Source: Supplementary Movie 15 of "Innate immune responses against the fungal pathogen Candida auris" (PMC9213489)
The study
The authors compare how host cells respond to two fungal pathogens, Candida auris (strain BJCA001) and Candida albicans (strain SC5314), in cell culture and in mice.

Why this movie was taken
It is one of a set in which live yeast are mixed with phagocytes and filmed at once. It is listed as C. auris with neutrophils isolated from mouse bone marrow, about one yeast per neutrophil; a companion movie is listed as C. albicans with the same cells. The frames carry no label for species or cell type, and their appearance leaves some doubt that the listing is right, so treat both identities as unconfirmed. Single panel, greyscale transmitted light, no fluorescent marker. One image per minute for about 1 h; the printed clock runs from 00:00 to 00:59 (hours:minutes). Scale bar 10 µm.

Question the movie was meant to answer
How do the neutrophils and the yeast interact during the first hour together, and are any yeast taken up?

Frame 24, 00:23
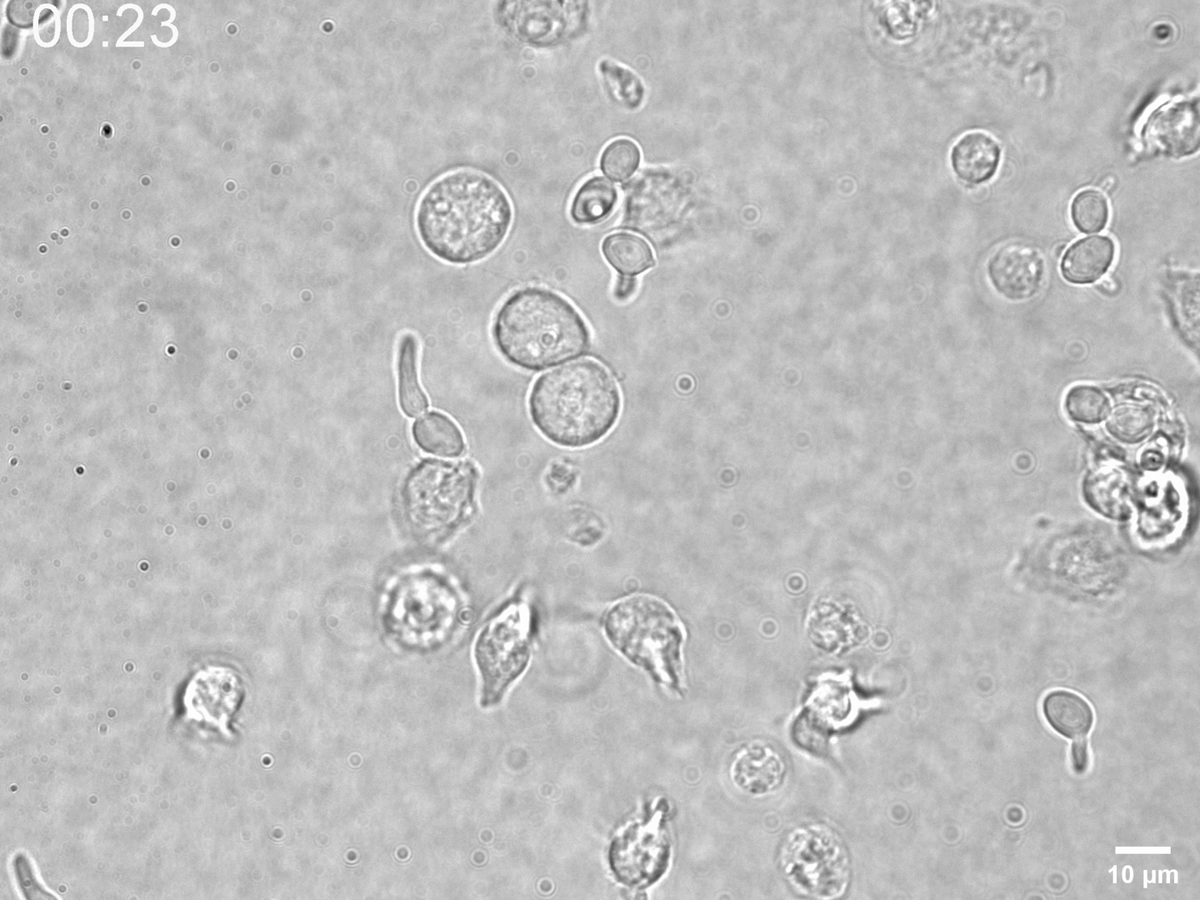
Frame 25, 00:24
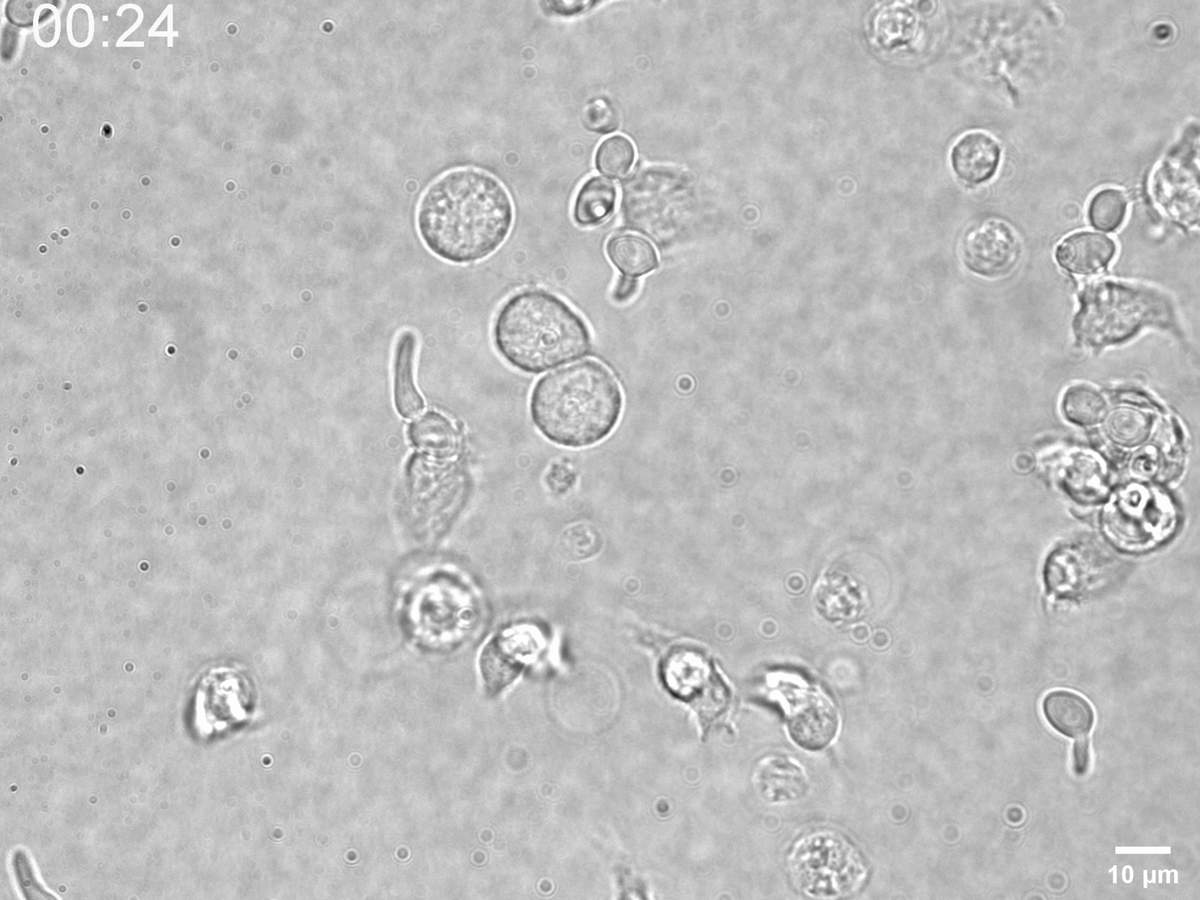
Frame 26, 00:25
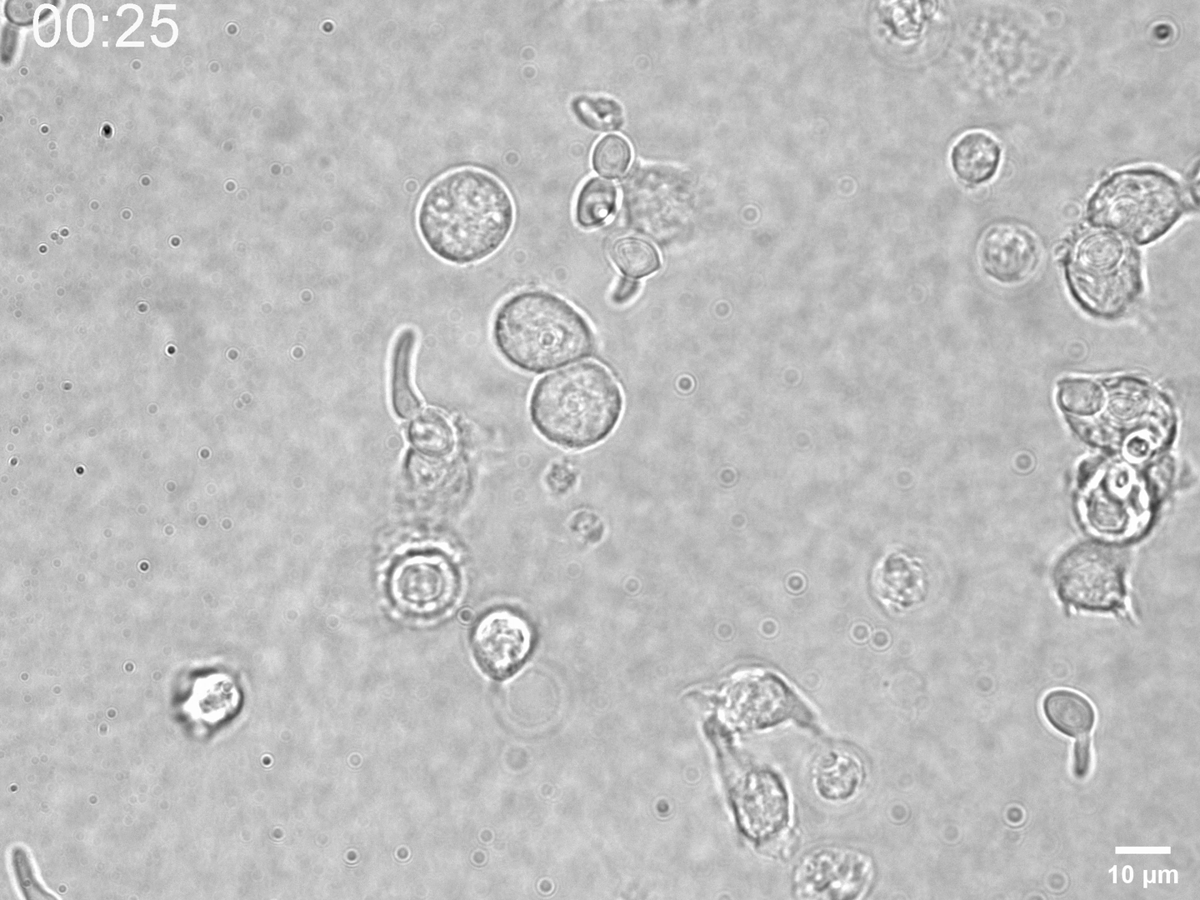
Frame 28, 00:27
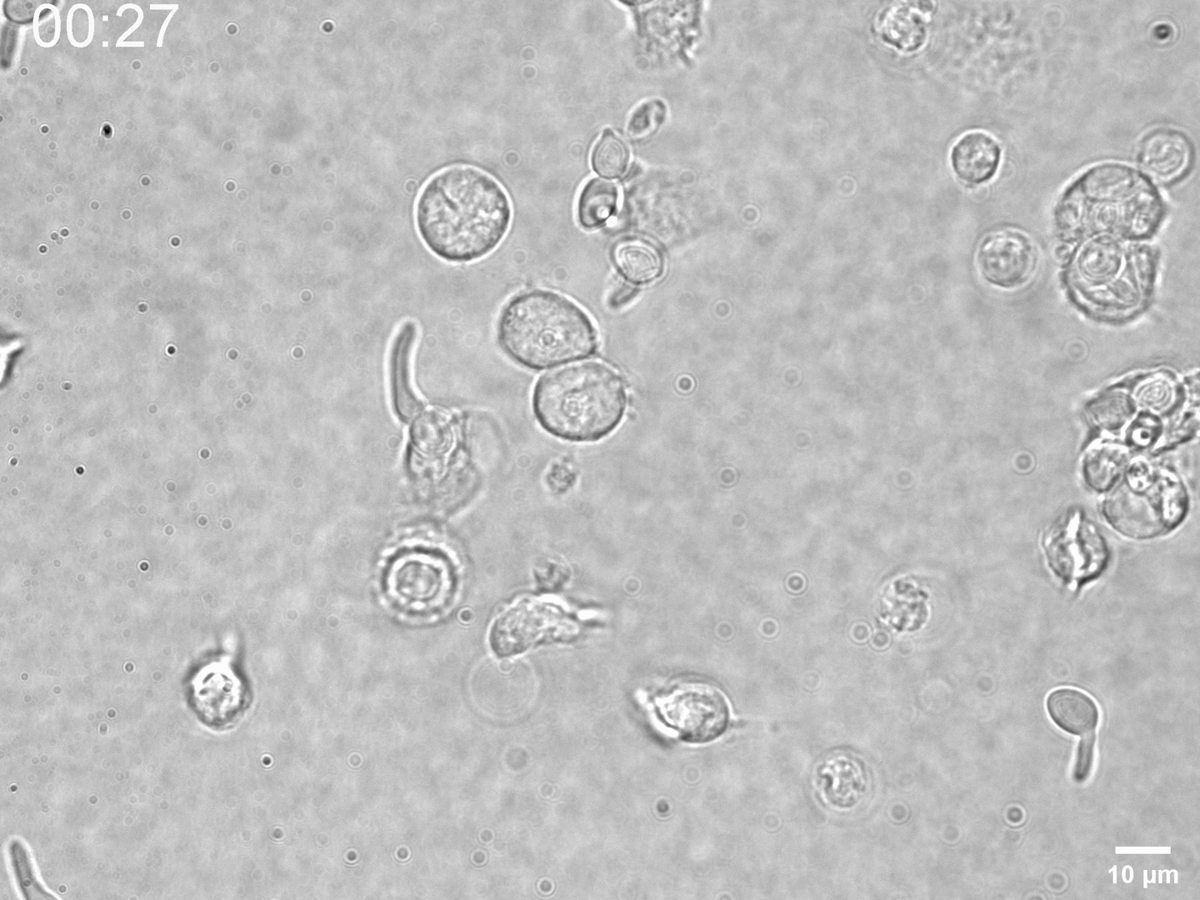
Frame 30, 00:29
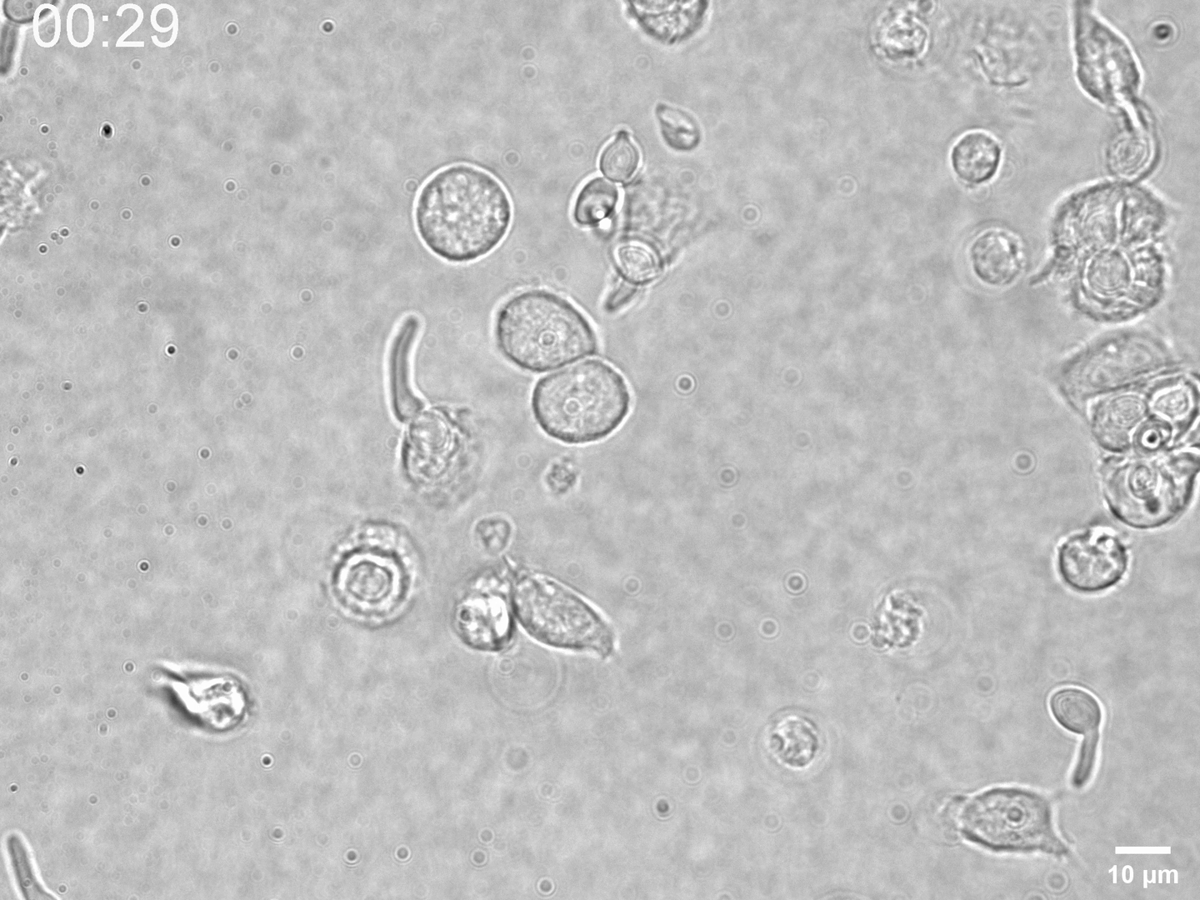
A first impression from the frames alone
Two phagocytes appear to hinge one filament at its mother-bud neck, then the fungus ends up with the second host. Seen: mother and tube are roughly in line while one host holds the mother (00:24-00:38). Once a second cell lies along the tube (00:40), the mother appears by 00:42 as a sharp oval swung sideways from the tube axis. By 00:59 an oval of the mother's size lies within the second cell and the first host is a faint sheet. Known: macrophages fold Candida albicans hyphae using actin and myosin II (PMC8053999). Inference: two cells pulling on opposite compartments may bend the filament at its constricted neck, so that prey too long for one cell is folded and handed over. Cooperative folding would differ from folding by one cell. The transfer and the identity of the last oval are uncertain.

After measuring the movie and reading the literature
Second immune cell takes over a curved fungus
In one event, a yeast growing a long tube was held by an immune cell at its round end until a second cell climbed onto the tube; the round end then appeared to pass into the second cell, while the tube, already curved, became only modestly more curved and did not hinge at its neck.

Stated first: the tests that would settle cause (3D wall label, labelled hosts, outside-only stain, inhibition of actin or myosin) cannot be run on this movie, and the one test that could, the neck angle, came out against the finding.

A yeast with a growing germ tube is first covered at its round mother cell by one phagocyte (frames 24-25). The tube keeps growing outside, from 14.4 to 22.5 µm. At frame 39 a second phagocyte reaches the tip and by frame 41 lies along the tube. By frames 43-44 the mother is a sharp oval pointing sideways. After frame 51 it moves about 12 µm leftward and ends in a bulge of the second cell, separated by a bright gap from the faint first cell. Automatic matching is weak after frame 48, so this last part rests on viewing every frame.

The fungus was not in line beforehand: turning from tip to mother was already about 70° at frames 34-38, gained while the tube grew free. With the second host it reached 83-103°, a gain of one to two trace errors, and the tip-to-mother distance fell by only about 1 µm. The neck angle did not change; the extra turn lies a few micrometres up the tube. Late traces near 150° are tentative, since mid-tube is hidden. 

Counts are small. Extra bending: 1 of 2 two-host filaments, 0 of 1 one-host filament, 0 of 5 other movies, of which only one has long germ tubes. Takeover: 1 clear and 1 doubtful of 2. I therefore commit to takeover of a shared filament (about 70%) and leave active bending by the second cell at about even odds. Cooperation between the two cells is not supported.

The species is probably C. albicans: the cells make germ tubes, and the paper's C. auris snapshots match the file listed as movie 16. The paper counts uptake only; I found no mention of bending or transfer in what I read. 

In print, a yeast engulfed by one macrophage and its hypha by a second is already shown (PMC3430864), and single macrophages fold hyphae, often at septa, with actin and myosin II (PMC8053999). Fungal cells also pass between phagocytes (PMC6746390). What is left as new is a second, smaller phagocyte ending up with the mother of a shared filament. It is one unlabelled 2D event, and whether the mother was ever inside the first cell is unknown. The deciding experiment compares curvature with one host, two hosts and after release, in 3D with an outside-only wall stain.

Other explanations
1. Cooperative traction, both cells needed (about 12%). For: both attached during frames 39-51. Against: no neck change; the tentative largest curve follows release; no fold in the other two-host filament; bending by one cell is known.
2. Growth curvature plus rotation, with little or no active bending (about 40%). For: turning rose from 39 to about 70° before the second host; the free lower-right tube also curves by itself; tip-to-mother distance hardly changes. Against: timing with the second cell, and the extra turn lies behind the tip.
3. Out-of-plane tilt or focus as the main cause of the apparent swing (about 15%). For: the mother looks round and ringed at frames 31-43, then oval and sharp. Against: traced length does not shorten and sharp walls at 44-48 show the curved shape.
4. Oval is a host vacuole or nucleus (below 10%). For: weak matching scores after frame 48. Against: sharp wall joined to the tube base at 44-48 and followable by eye in every frame.
5. Mother only covered, never internalised, by the first cell (about 40%; compatible with takeover). It would make this plain competition for a surface-bound particle.
Rivals overlap and do not sum to 100.

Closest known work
PMC3430864 (passages read): nearest. C. albicans: a yeast cell was engulfed leaving the growing hypha exposed, and the hypha was then engulfed by a second macrophage (Video 3), with extensive stretching. Same: two phagocytes on opposite ends of one filament. Differs: macrophages; the second cell's membrane retracted; no bending or passage of the mother to the second cell in the passages read. Left as new: the second cell ending with the mother, in what are probably neutrophils.
PMC8053999 (passages and a long section read): single macrophages of several types fold hyphae, often at septal junctions, using actin and myosin II; curved or obtuse counts as moderate. Same: curving of an engulfed filament. Differs: no two-host folding or takeover found in what I read.
PMC6746390 (passages read): conidia shuttled from neutrophils to macrophages in zebrafish; neutrophil-to-neutrophil transfer by drop-off. Differs: conidia, no filament.
PMC3305454 (passages read): C. albicans mutant cells that detach are engulfed by neighbouring macrophages. Differs: detached, not shared.
PMC3809565 (opened, keyword search gave no match): C. albicans with PMNs and macrophages.
PMC10581180, PMC12256248, PMC9302974 (abstract openings only): folding with Cx43, swarming on hyphae, Cryptococcus transfer.

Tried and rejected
Neck hinge: rejected, neck angle unchanged within error. 'Roughly in line' start: rejected. Cooperative folding as the main reading: not supported, 1 of 2 two-host filaments, and that one with only a modest gain. Drift and repeated frames: excluded. Automatic tracking of the mother: failed in part; forward and backward tracks agree only roughly around frames 52-54, the forward track drifts off after 55, the backward track also misplaces the mother at frames 44-51, and a track from frame 28 to 44 locked onto host texture; those numbers were not used. Drift from a large round cell was unusable because the cell changes and leaves. A first panel of the lower-right filament cut off the mother and was redone. The one-host filament and the second two-host filament were judged by eye, not traced.

